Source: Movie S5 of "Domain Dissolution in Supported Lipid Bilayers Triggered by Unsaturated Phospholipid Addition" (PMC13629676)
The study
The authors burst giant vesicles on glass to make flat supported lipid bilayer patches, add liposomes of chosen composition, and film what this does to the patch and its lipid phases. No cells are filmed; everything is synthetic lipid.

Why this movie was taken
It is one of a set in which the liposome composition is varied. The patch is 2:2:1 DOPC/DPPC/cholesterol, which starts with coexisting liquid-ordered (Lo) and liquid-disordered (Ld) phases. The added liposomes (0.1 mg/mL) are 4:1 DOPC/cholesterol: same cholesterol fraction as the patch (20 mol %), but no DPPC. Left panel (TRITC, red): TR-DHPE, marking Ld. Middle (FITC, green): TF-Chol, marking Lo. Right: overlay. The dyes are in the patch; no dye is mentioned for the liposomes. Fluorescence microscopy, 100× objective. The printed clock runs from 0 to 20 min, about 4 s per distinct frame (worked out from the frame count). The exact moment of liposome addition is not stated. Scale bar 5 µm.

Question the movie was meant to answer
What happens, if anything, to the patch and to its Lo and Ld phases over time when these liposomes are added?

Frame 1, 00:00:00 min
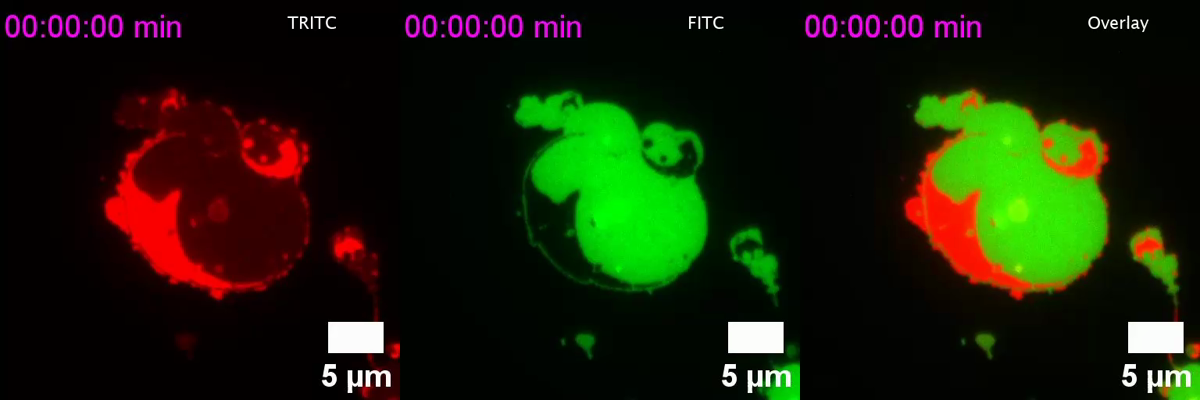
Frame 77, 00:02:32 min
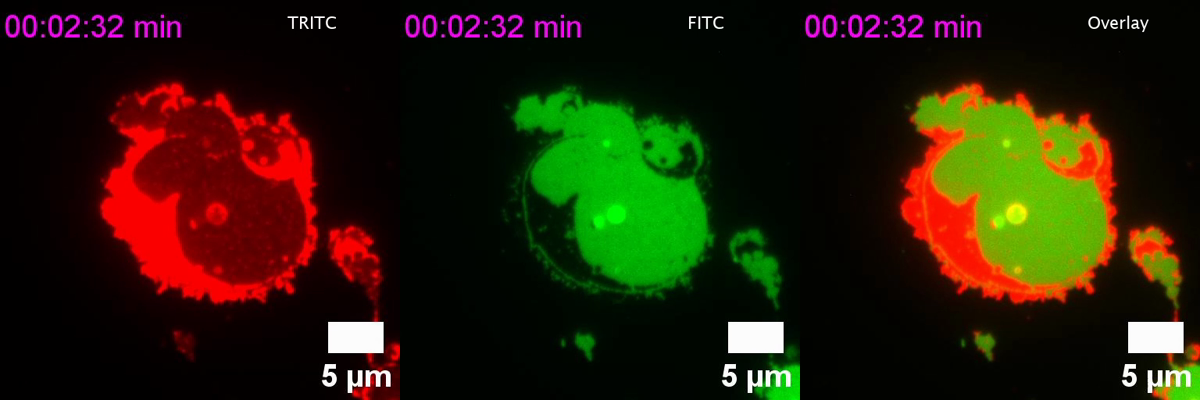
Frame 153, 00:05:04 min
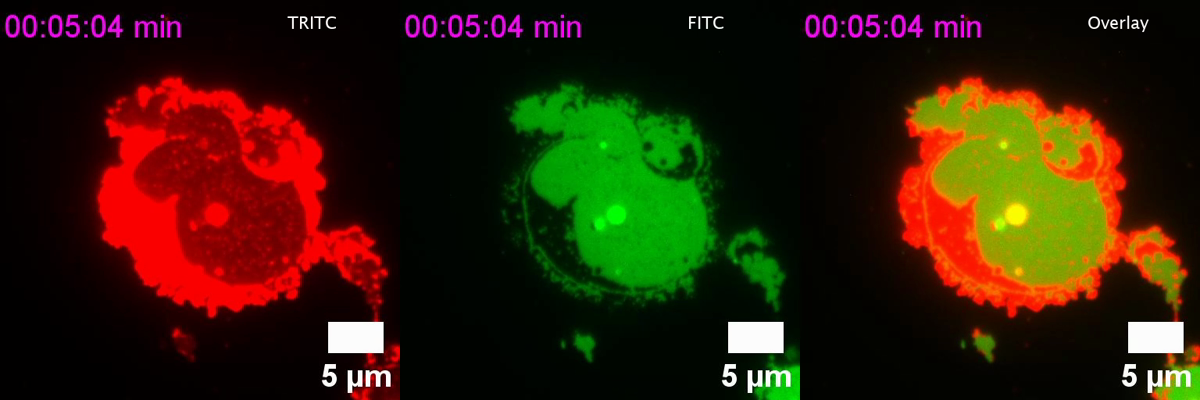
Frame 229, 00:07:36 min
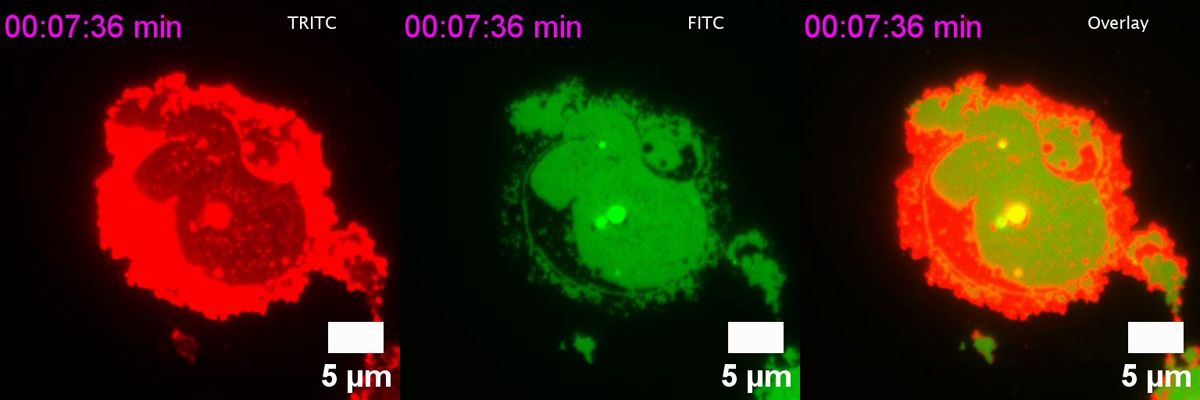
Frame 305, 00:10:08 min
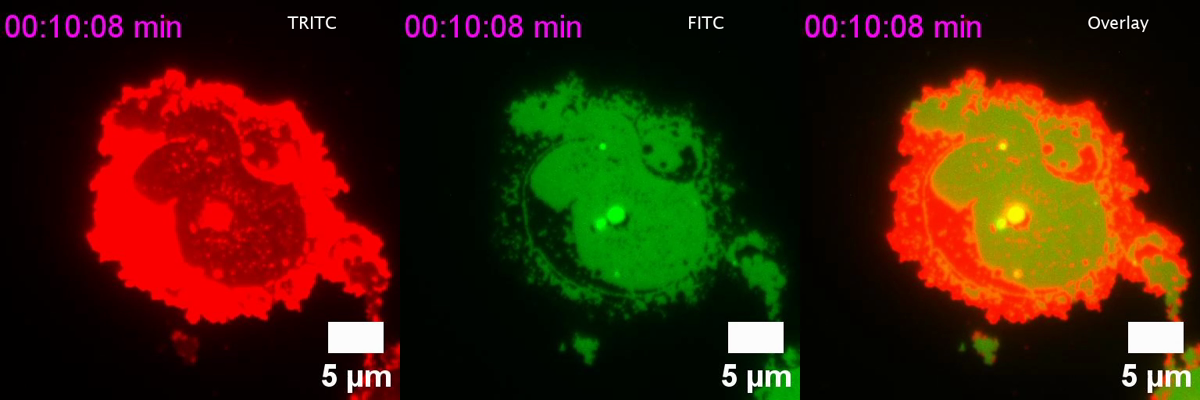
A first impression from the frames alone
An almost Ld-free fragment barely grows for about 15 min while Ld-bordered membranes beside it expand, and it enlarges only once an Ld bridge joins it. Seen: the small fragment keeps roughly the same footprint from 0:00 to about 15:12. In the same bath the main patch grows continuously, and the neighbouring fragment, which starts with an Ld arc, extends an Ld rim. After the bridge forms at about 15:36 to 16:00, membrane fills in around the small fragment. Inference: liposome incorporation may need an Ld edge, so an Lo-only edge would be nearly inert and growth would be self-reinforcing because added DOPC makes more Ld edge. Alternatives are small size, stronger pinning, or different adhesion. The notes do not use this built-in comparison.

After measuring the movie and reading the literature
Small ordered membrane fragment grows before contact
A tiny membrane island, first taken to be inert until a neighbouring patch touched it, about doubles in area before contact; its edge moves more slowly than the main patch's, and this movie cannot say whether that is because it is small, ordered or stuck.

The candidate says that a small liquid-ordered island stays inert for 15 minutes and grows only once a disordered bridge reaches it, suggesting that liposomes need a disordered edge. Two tests that would settle this are missing or failed. This movie contains no disordered patch of the same size, and my own preferred cause, small size, was not significant across 10 isolated patches. So the cause of slow growth is untested.

What is seen is one island in one movie. Its TF-Chol area rises from 2.07 to 4.8 µm² before contact, and fixed thresholds agree at 2.0-2.2x. Fold growth matches the main patch (about 2.15x). Its edge is nevertheless slow: 0.03-0.08 µm/min against 0.22-0.24 in free sectors of the main patch. That half of the observation stands.

The gap closes at about 15:20-15:28. Red floods in and green dilutes, as expected when two fluid bilayers join. In the first 0.8 min the green half-max outline barely moves, so the immediate change is dye, not area. Over 16-20 min the tip is slightly faster than in the five minutes before contact, and the sides are clearly faster, mainly from 16.8 min. By eye this is film from the advancing main front merging in, and the nearby main front roughly doubles its own speed then. A contribution from the join is not excluded.

The disordered-edge requirement fails on counts. All 6 of 6 isolated ordered-edged patches (2 here, 3 in S4, 1 in si_003) advance before contact, at 0.17-0.69 of their main patch's rate. Small disordered-edged objects are not consistently faster (0, 0.24, 0 and 1.91 of the main rate), though some may be unruptured vesicles. Fifteen sectors of the main patch show no significant link between edge phase and advance.

Some evidence points the other way. All six ordered-edged patches are slower than their main patch; within S5 rate follows disordered edge fraction as well as size; the outer-ring trend is positive; two ordered sectors start slowly; and the S4 liposomes contain DPPC. A modest rate difference is therefore possible, but not an on/off gate.

The source paper already reports satellites that enlarge and are absorbed. Its Figure 10, for this experiment, could not be opened. I found nothing in print on phase-dependent edge growth, but the search was limited. Verdict: an ordinary satellite patch; the claimed inertness is not real, and a trigger by the bridge is not shown.

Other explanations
1) An Ld edge is required and an Lo edge is nearly inert (reader): about 0.08. For: in S5 the fragment, neighbour and main patch rank by Ld edge (0, 0.19, 0.64) as they rank by rate, but also by size; the mostly Lo sectors at 80° and 120° start slowly and 120° stays slow; all 6 Lo-edged patches are slower than their main patch. Against: 6 of 6 Lo-edged patches grow; Ld-edged small patches are not faster (relative advance 0, 0.24, 0, 1.91 at threshold 80; 0, 0, 0.22, 0.45, 0, 1.12 at 50; edge-Ld rho -0.20 and -0.49, p 0.59 and 0.15). The zero-growth Ld-marked objects may be unruptured vesicles and the two ratios above 1 are patches of 0.5-0.7 µm² in si_002, so this comparison is weak. In S5, 15 main-patch sectors show no significant link (rho 0.28-0.45, p 0.09-0.31 outer ring; inner about 0), though the trend at the outer ring is positive and many Lo sectors already carry a thin red rim. The S4 patches received DPPC-containing liposomes.

2) Small size (perimeter, dye or mobile lipid): 0.3; size correlation not significant.

3) Local pinning or different adhesion: 0.3; main front is uneven from sector to sector; not testable here.

4) New membrane round the fragment is too dim to see: 0.1; half-max outlines hardly change when dye floods in, but the fixed-threshold red area goes from 5.7 to 7.7 µm², so a very dim halo is not excluded.

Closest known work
PMC13629676 (source, opened): same system; satellites enlarge and are subsumed; differs in not comparing edges by phase or size. PMC9097520 (opened at passages): GUV-derived patches on glass; cites earlier work that free membrane edges catalyse SUV fusion and says merging is favoured because it removes edge; no phase-separated patches. What is left as new: only that small Lo-edged satellites also grow with 4:1 DOPC/cholesterol, an unremarkable extension. Six searches found nothing on phase-dependent patch-edge growth; they cover open-access titles and abstracts only.

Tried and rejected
Constant footprint: rejected. Burst at contact: not seen in the first 0.8 min; later side expansion is seen but coincides with merging film. Hidden halo: none at half-max. Edge-phase dependence: no significant correlation in 15 sectors of one patch or 10 isolated patches. Size as the cause: my own first explanation, tested and not significant. An earlier area-based estimate of the si_004 main patch was inflated by absorbed neighbours; the median front advance is 0.38-0.58 µm. Fragment TF-Chol total doubles before contact (28379 to 60538): not pursued, as haze, display scaling, mask threshold and lipid exchange cannot be separated. Main-patch red is largely saturated and was not used quantitatively.

